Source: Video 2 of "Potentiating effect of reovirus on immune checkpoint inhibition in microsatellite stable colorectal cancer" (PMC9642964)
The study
The authors test reovirus and an antibody against the immune checkpoint receptor PD-1, alone and together, on colorectal cancer cell lines and mouse tumours that are either microsatellite stable or unstable.

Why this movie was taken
It follows cell death in culture over time. HT29 human colorectal cancer cells (microsatellite stable) were co-cultured with healthy human blood mononuclear cells (1:5) and imaged in an IncuCyte S3, phase contrast with green and red overlay. Nuclight Green labels nuclei; Cytotox Red marks dead cells. Four panels: Control (PBS, top left), ICI (taken to be anti-PD-1, nivolumab 2 nM, top right), REO (reovirus, MOI 2, bottom left), Combo (both, bottom right). Images were taken every 2 h; the printed clock runs from 0 to 6 days (144 h). A scale bar is drawn but its value is not readable here. The broad green haze at panel edges is not explained in the paper.

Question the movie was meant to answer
How do cell number, shape and red dead-cell signal change over time in each panel, and do the four treatments differ?

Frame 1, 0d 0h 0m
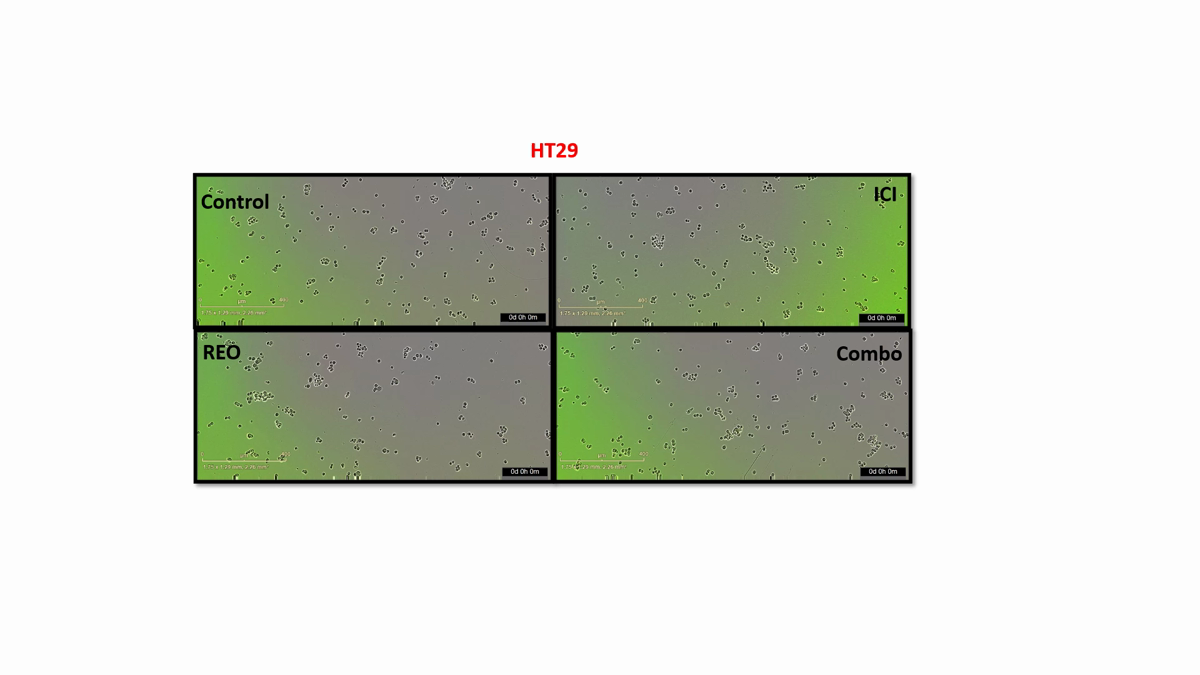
HT29 cells are colorectal carcinoma cells that normally settle, spread and divide into tight, adherent epithelial islands. The design pairs them with blood mononuclear cells, chiefly lymphocytes and monocytes, from an unrelated donor, so some T cells may recognise them as foreign.

The experiment probes two ways of killing the tumour cells. Reovirus is known from other work to enter through junctional adhesion molecule A, replicate in the cytoplasm and trigger programmed death, often more readily where Ras signalling is high (PMC9179526); HT29 carries activating BRAF V600E. In HT29 itself, type 3 Dearing reoviruses killed without switching on necroptosis, and apoptosis was the likelier route (PMC9916669). Anti-PD-1 kills nothing directly: it lifts a brake on T cells, so it can help only if those cells are engaged. Cytotox Red enters cells whose membrane has failed, making it a late marker of death.

At time zero the cells in all four panels are rounded, singly or in small clumps, with most of the surface bare. They look freshly seeded and not yet spread, and the panels start broadly alike. Nearly all belong to one large size class, about 20–30 µm across with the bright halo, so few if any lymphocytes appear to be in the wells yet. No Cytotox signal is present anywhere. The diffuse haze is not nuclear, so it says nothing about Nuclight-labelled cell number.

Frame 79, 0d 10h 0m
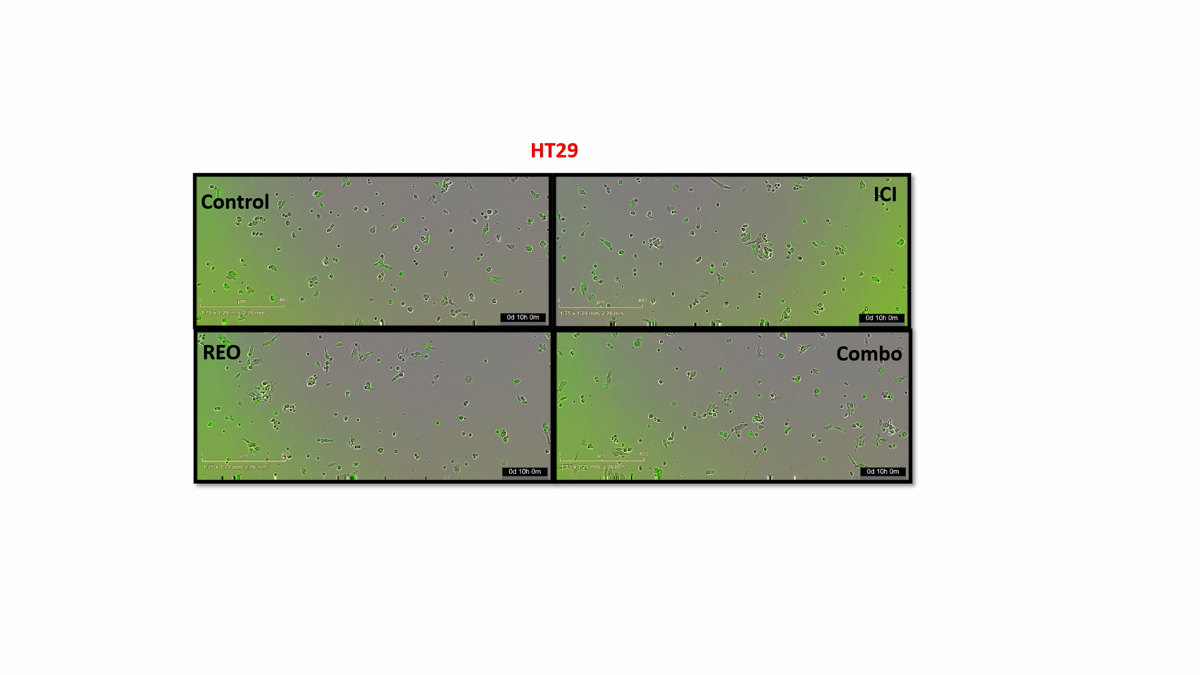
The cells are attaching to the plastic and spreading, at much the same pace in every panel. Until about 4 h most stay round; from 6 to 10 h a growing minority flatten or stretch into spindles, which probably reflects integrin adhesion and actin-driven protrusion. Neighbours also gather: in the ICI panel a loose string of cells draws into a compact clump by about 6 h, consistent with motility and cell-cell adhesion. The spindles arise from the large cells seen at seeding, with no separate small population among them, so they are probably HT29.

Nuclight signal, absent from cells up to about 4 h, appears around 6 h and strengthens by 10 h across all panels. With no matching rise in cell number, this probably reflects gradual dye uptake or reporter expression rather than division.

Not one Cytotox spot appears in any panel, which is unusual for a freshly seeded culture, where some cells are always damaged. The dye may not yet be in the medium, so its absence cannot be taken as proof that every cell is alive, nor used to judge virus or antibody.

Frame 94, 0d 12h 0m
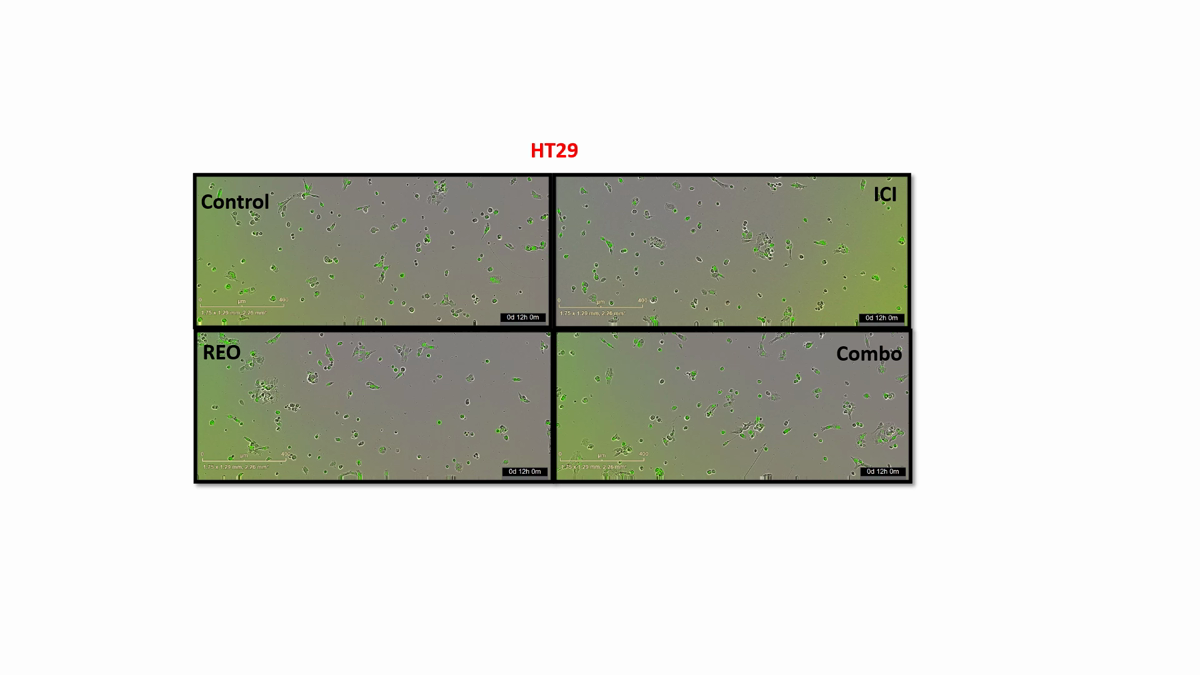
The cells are still in the attachment phase, spreading a little further rather than multiplying or dying. In the Combo panel, cells in the central cluster and in the one nearest the far edge flatten and extend more processes, while the large ICI clump stays together as its members settle against one another. This fits cells pulling on new substrate adhesions while keeping hold of their neighbours. Many single cells remain round in every panel; they are as large as their spreading neighbours, so they are probably slower-attaching HT29 rather than lymphocytes.

Nuclight signal stands out in somewhat more cells, though part of that gain may be contrast, because the surrounding haze has faded. Cell number is not clearly higher, so division is not needed to explain it.

No Cytotox appears in any panel, and the panels named for reovirus spread much like the others. At 12 h neither adhesion nor spreading differs between treatments, but with no dye signal at all, membrane integrity is untested and the virus may not yet have been added.

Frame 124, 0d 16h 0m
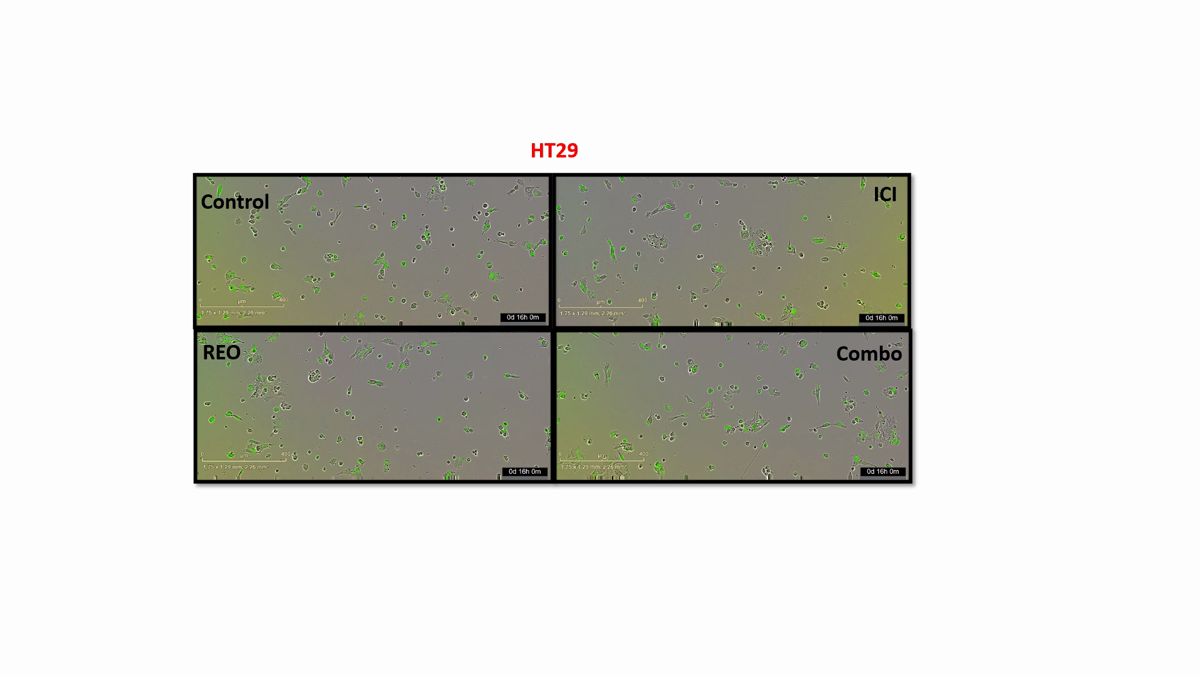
The adherent cells keep flattening and crawling, and some clumps are opening into low, spread patches while their members stay in contact. In the ICI panel the large clump lies flatter with more ragged edges, and a few elongated cells change shape or position between scans, so they are motile. In the Combo panel the group at the far edge fans out along the plastic. Actin-driven protrusion gaining on cell-cell cohesion would probably do this. Many spindles carry Nuclight, which fits tumour cells.

Comparable spreading in Control and REO means neither agent is needed for it, and nothing has visibly stopped it. I see no clear division or consistent gain in cell number; the area the cells cover rises a little because each one is flatter.

No Cytotox appears on any cell in any panel; the haze has changed tint, but it is diffuse and so cannot be read as death. By 16 h there is still no visible sign of lysis, though with no dead cell marked at all the dye may simply not be present.

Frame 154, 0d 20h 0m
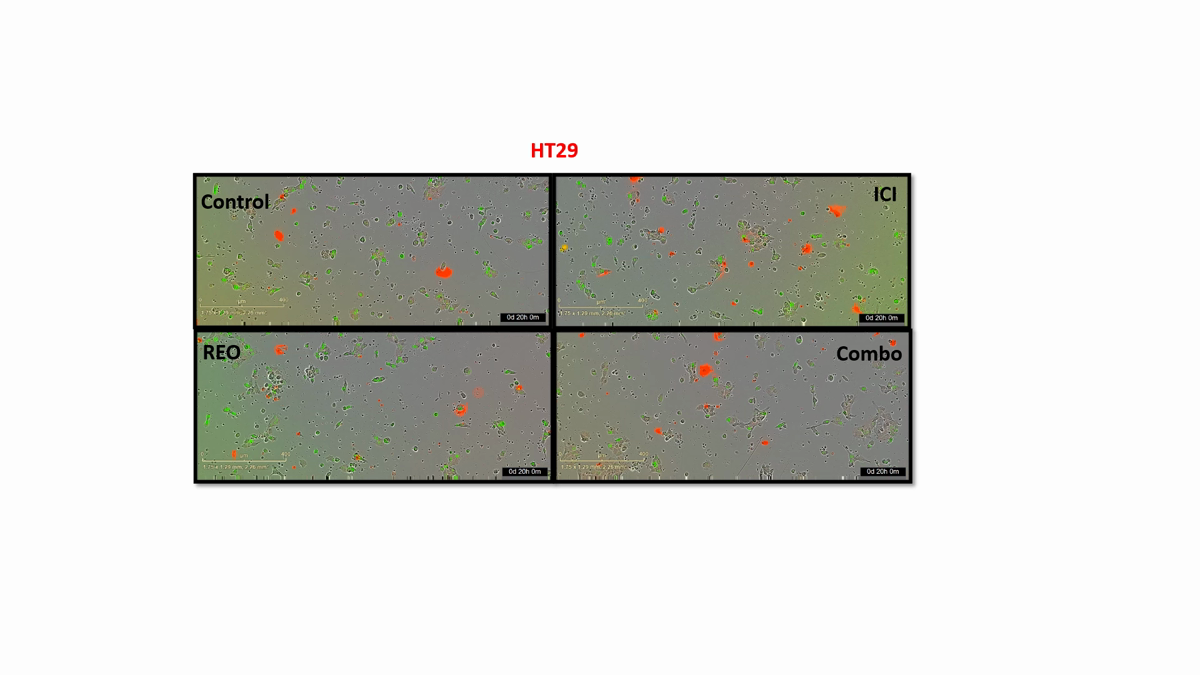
The co-culture appears to have just received its mononuclear cells, and probably the Cytotox dye and treatments too. Between 18 and 20 h, small round bodies appear across all four panels, scattered over bare plastic and among the clumps: bodies under about 20 µm, halo included, go from roughly 15 to 80–100 per panel. They fit lymphocytes, and so sudden an increase is too fast and too uniform for division. The authors' companion movie of LIM2405 cells shows the same step at the same clock time, which supports a planned addition.

Cytotox signal also appears in every panel within that one interval, Control included, so it cannot be read as killing by virus or anti-PD-1. Its total absence until now is best explained by absence of the dye. Some patches are wider than a single cell and lie where no comparable clump stood, so they are probably dead-cell aggregates or dye clumps brought in with the addition. Smaller spots on HT29 clumps could be dying tumour cells or dead blood cells lying on them.

Most adherent clumps remain in place. In Combo the Nuclight-bearing bodies drop from about 60 to 33 while they hold steady or rise elsewhere; with the clumps still there, handling or display scaling is likelier than death.

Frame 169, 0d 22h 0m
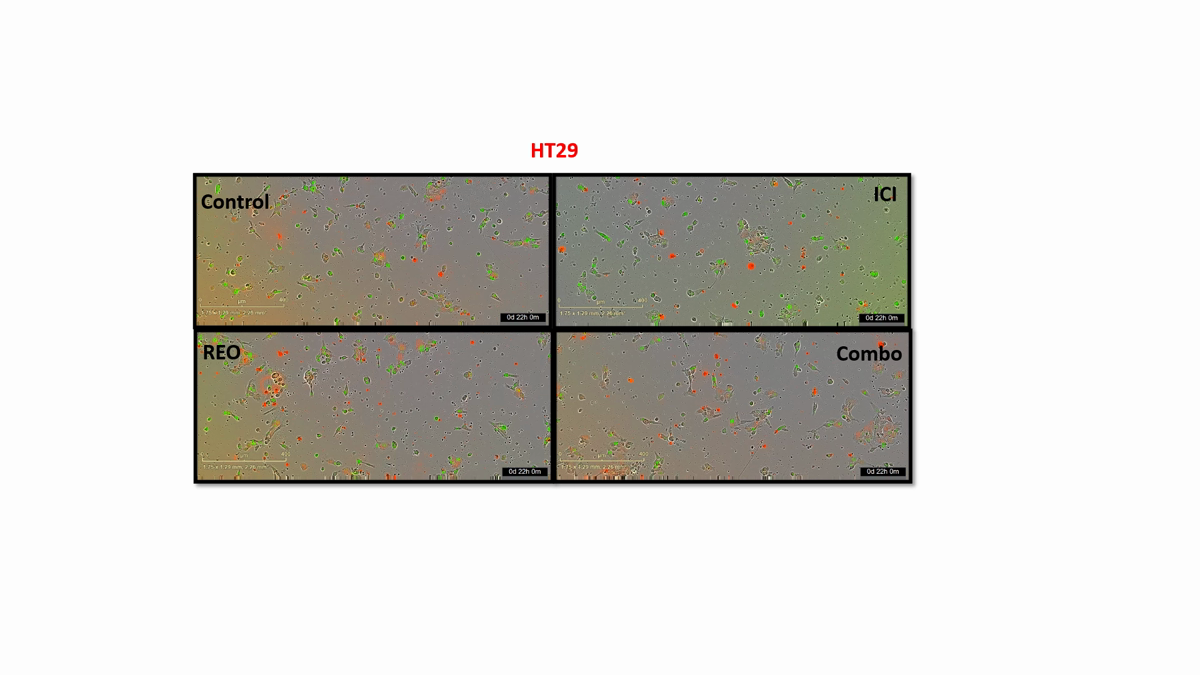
The dye is now marking dead material on the scale of single cells, while most HT29 cells remain attached and keep extending processes. The large Cytotox patches in Control, ICI and Combo have vanished or shrunk within 2 h. This supports the earlier guess of loose aggregates or dye clumps, which could have drifted off or dispersed, because adherent tumour cells dying in place would probably leave remnants.

Small Cytotox spots number about 50 in REO and in Combo against 37 in Control and 28 in ICI. The largest change is in REO, where Cytotox jumps within these 2 h from a few spots to a ring-shaped patch roughly 140 µm across, beneath and around the clump of rounded cells. Some members have probably lost membrane integrity and left stained nucleic acid on the plastic. If virus arrived with the mononuclear cells, a lytic cycle is unlikely to be finished; dead blood cells or damage before or during handling fit better. Fainter, broad Cytotox also lies over attached groups in Control and at Combo's far edge, so such patches do not need the virus.

Spindles lengthen in Control and REO alike, so reovirus has not stopped spreading. Most small round bodies stay unlabelled, consistent with largely viable lymphocytes.

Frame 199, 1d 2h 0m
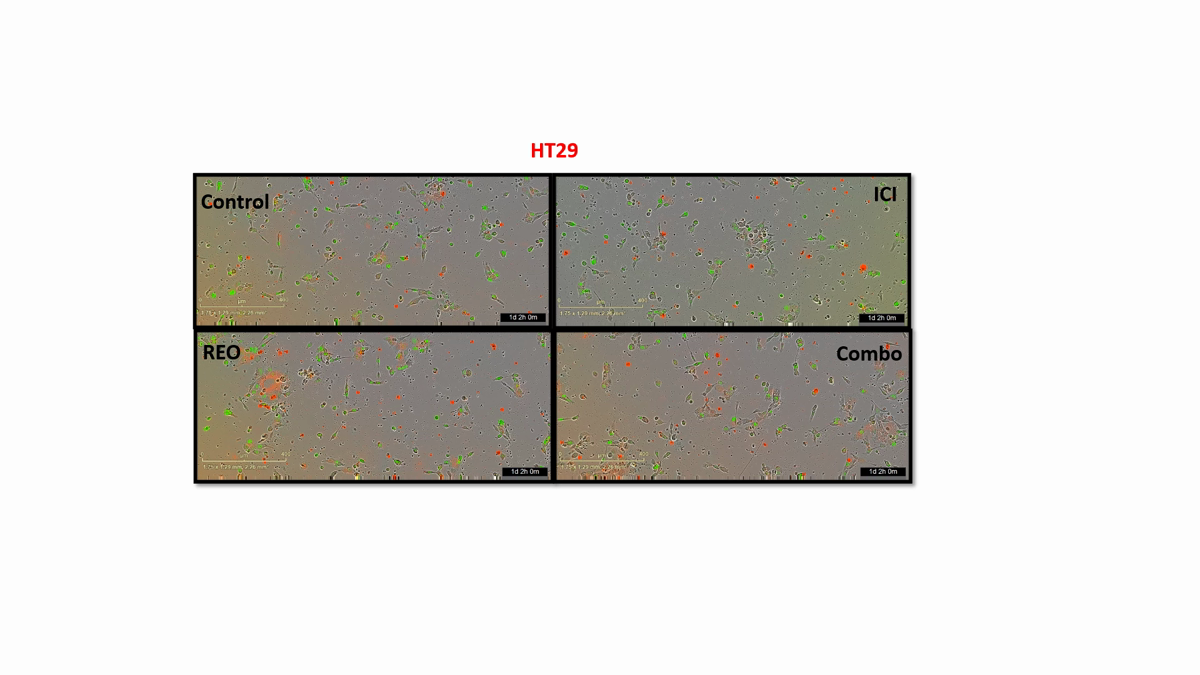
The tumour cells mostly stay attached and keep remodelling, while death in REO stays concentrated in one place. The ring-shaped Cytotox patch that appeared there by 22 h keeps the same extent through 24 and 26 h, as the phase-bright rounded cells over it become fewer and a loose stream of cells lengthens beside it. Some members have probably leaked stained nucleic acid onto the plastic, and others may have crawled off it. The clump was already rounded before the dye arrived, so pre-existing damage is as plausible as early reovirus lysis; dead blood cells caught on it could also contribute.

Elsewhere Cytotox does not rise steadily. Several Control spots fade or vanish, and ICI loses some while a larger one appears near its far edge, more like drifting debris than spreading death.

The ICI clump loosens into a broader, flatter group, and spindles remain common in REO and Combo, so adhesion and motility persist under every treatment. Small round bodies remain scattered among the tumour cells, with no clear treatment-specific gathering that would suggest T-cell attack.

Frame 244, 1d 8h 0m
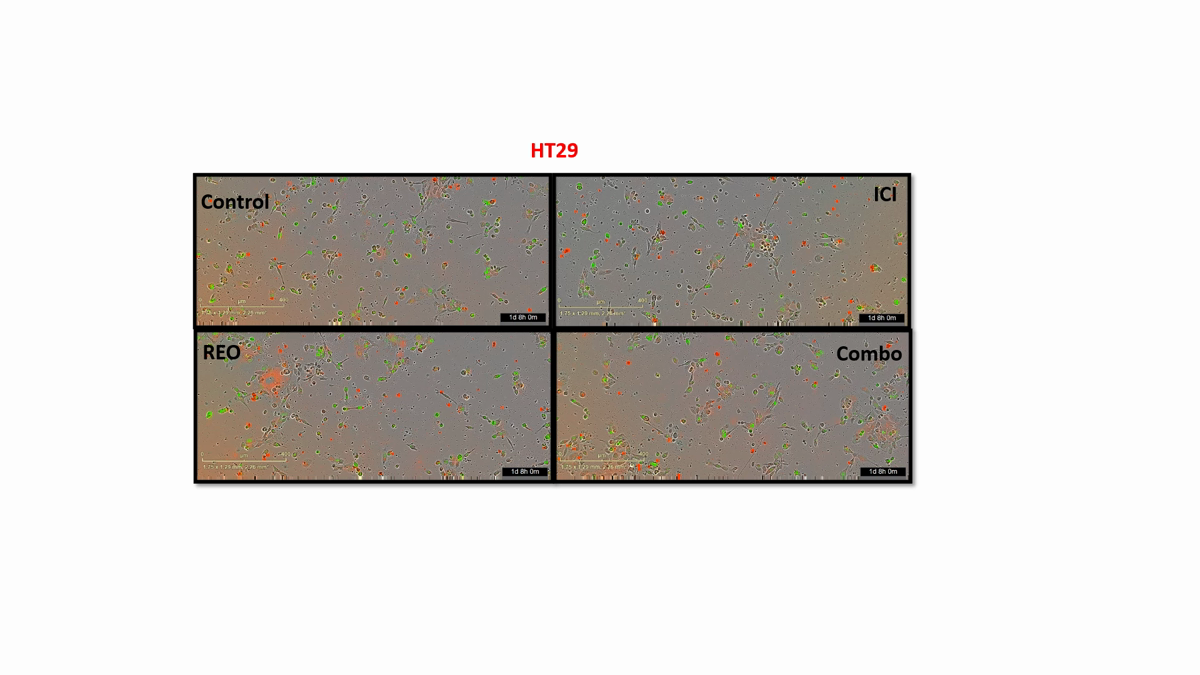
The tumour cells are still mostly viable and motile, and death in REO has not visibly spread from its first focus. The Cytotox ring there stays in place at nearly the same size, about 140 µm across, with a clear centre, which fits dead material stuck to the plastic with dye bound to its nucleic acid. The clump of rounded cells beside it stays largely Cytotox-negative and loosens by 32 h, so its members are probably starting to spread. That argues against a fast wave of lysis passing between neighbours, though these cells could be infected without yet leaking.

Control also shows more small Cytotox spots by 32 h, so some death needs neither agent: blood cells may be dying in culture, or donor lymphocytes may be killing unrelated tumour cells. In ICI the large clump does two things at once: from about 30 h phase-bright rounded cells collect into a tight knot on one side, while other members stretch outward as long spindles. Rounding could reflect mitosis, detachment or early damage, and the movie does not tell which. Nuclight looks weaker in ICI, but without matching cell loss this does not show killing.

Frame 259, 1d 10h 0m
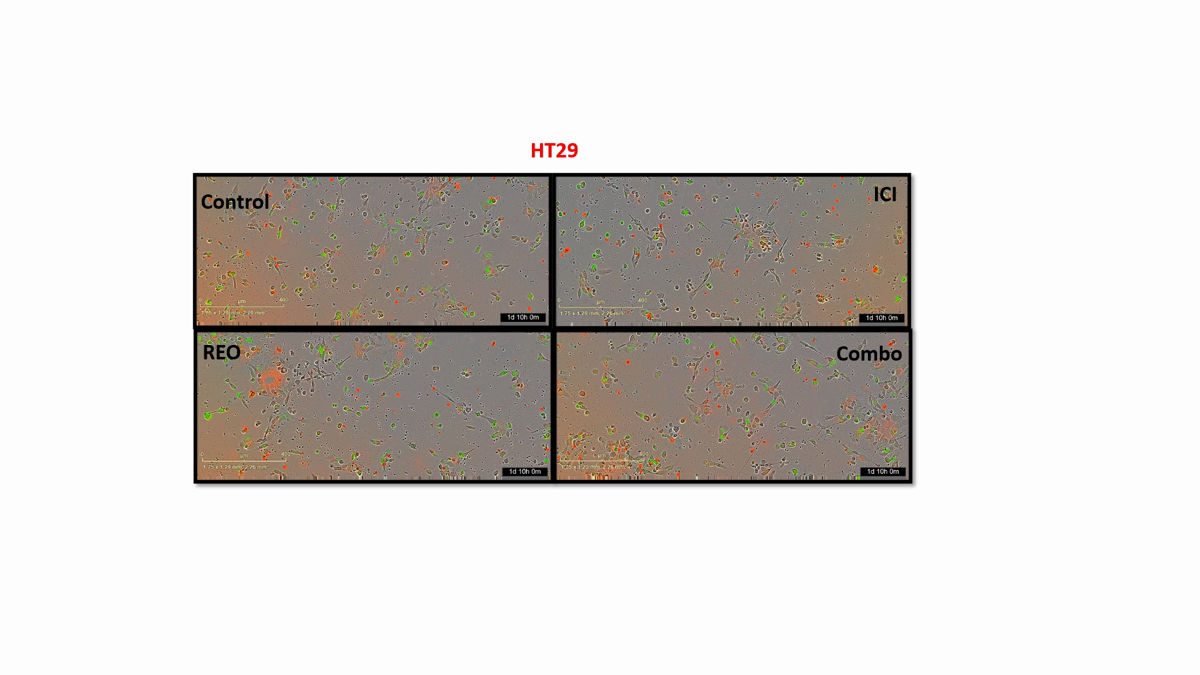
The tumour cells keep crawling and reshaping, while Cytotox steps up by about the same amount in three of the four panels. Between 32 and 34 h the marked area grows by roughly a third in Control, ICI and Combo alike and stays level in REO. A step shared with Control and absent from the virus-only panel points to background death in the co-culture, dye build-up or display rather than to either agent.

In REO the first Cytotox focus stays put, and the clump beside it fans out into separate slender cells that remain largely unmarked. Those cells were rounded for hours and now adhere and crawl, so rounding there was not a sign of dying.

In ICI the large clump keeps the shape it had at 32 h, a rounded knot with spindles reaching outward. In Combo, the central cells rearrange into a looser, flatter group, and the weak, diffuse Cytotox over the central and far-edge groups gains in extent. Many of those cells are still spread, so this could be released nucleic acid or dim background rather than cells newly losing membrane integrity. At 34 h many cells in REO and Combo remain functional, though they could be infected without visible damage.

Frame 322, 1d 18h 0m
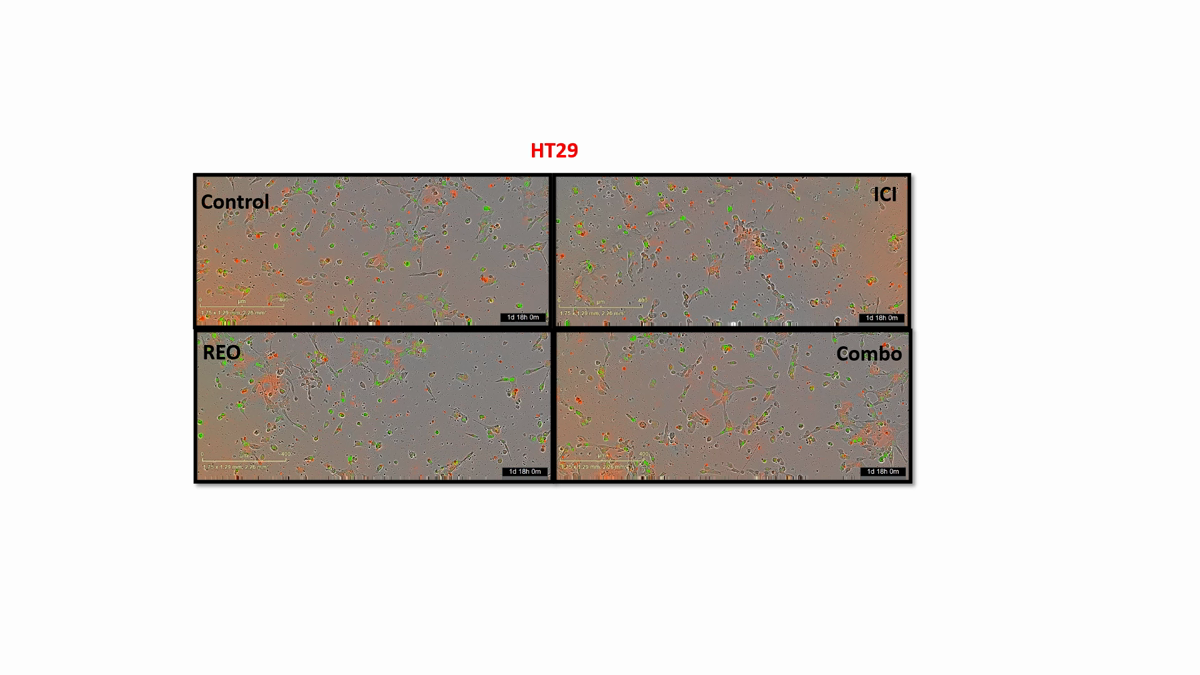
Cytotox is building within attached groups in Control, ICI and Combo, while many of their neighbours keep crawling. In ICI the marked area over the large clump about doubles between 34 and 42 h and is clear across its core, although its edge cells still stretch outward; a small neighbouring group also gains signal. T-cell attack eased by anti-PD-1 could do this, but Control's marked area also rises, so stress within clumps or dead blood cells caught on them may be enough, and I see no clear lymphocyte swarm.

In Combo, Cytotox strengthens over the far-edge group, making real death there more likely than the dim background I allowed for earlier. Long spindles nonetheless persist among the central cells. The near-edge cluster looks smaller at 42 h, but the whole field has slipped by about 45 µm in every panel, which carries part of it out of view.

REO's first focus stays put and its marked area hardly changes, while the cells beside it keep spreading without broad Cytotox uptake, so spreading lysis is still not evident. In ICI, separate cells line up end to end into short chains from about 36 to 40 h, and these are plain by 42 h, consistent with crawling cells that adhere on contact.

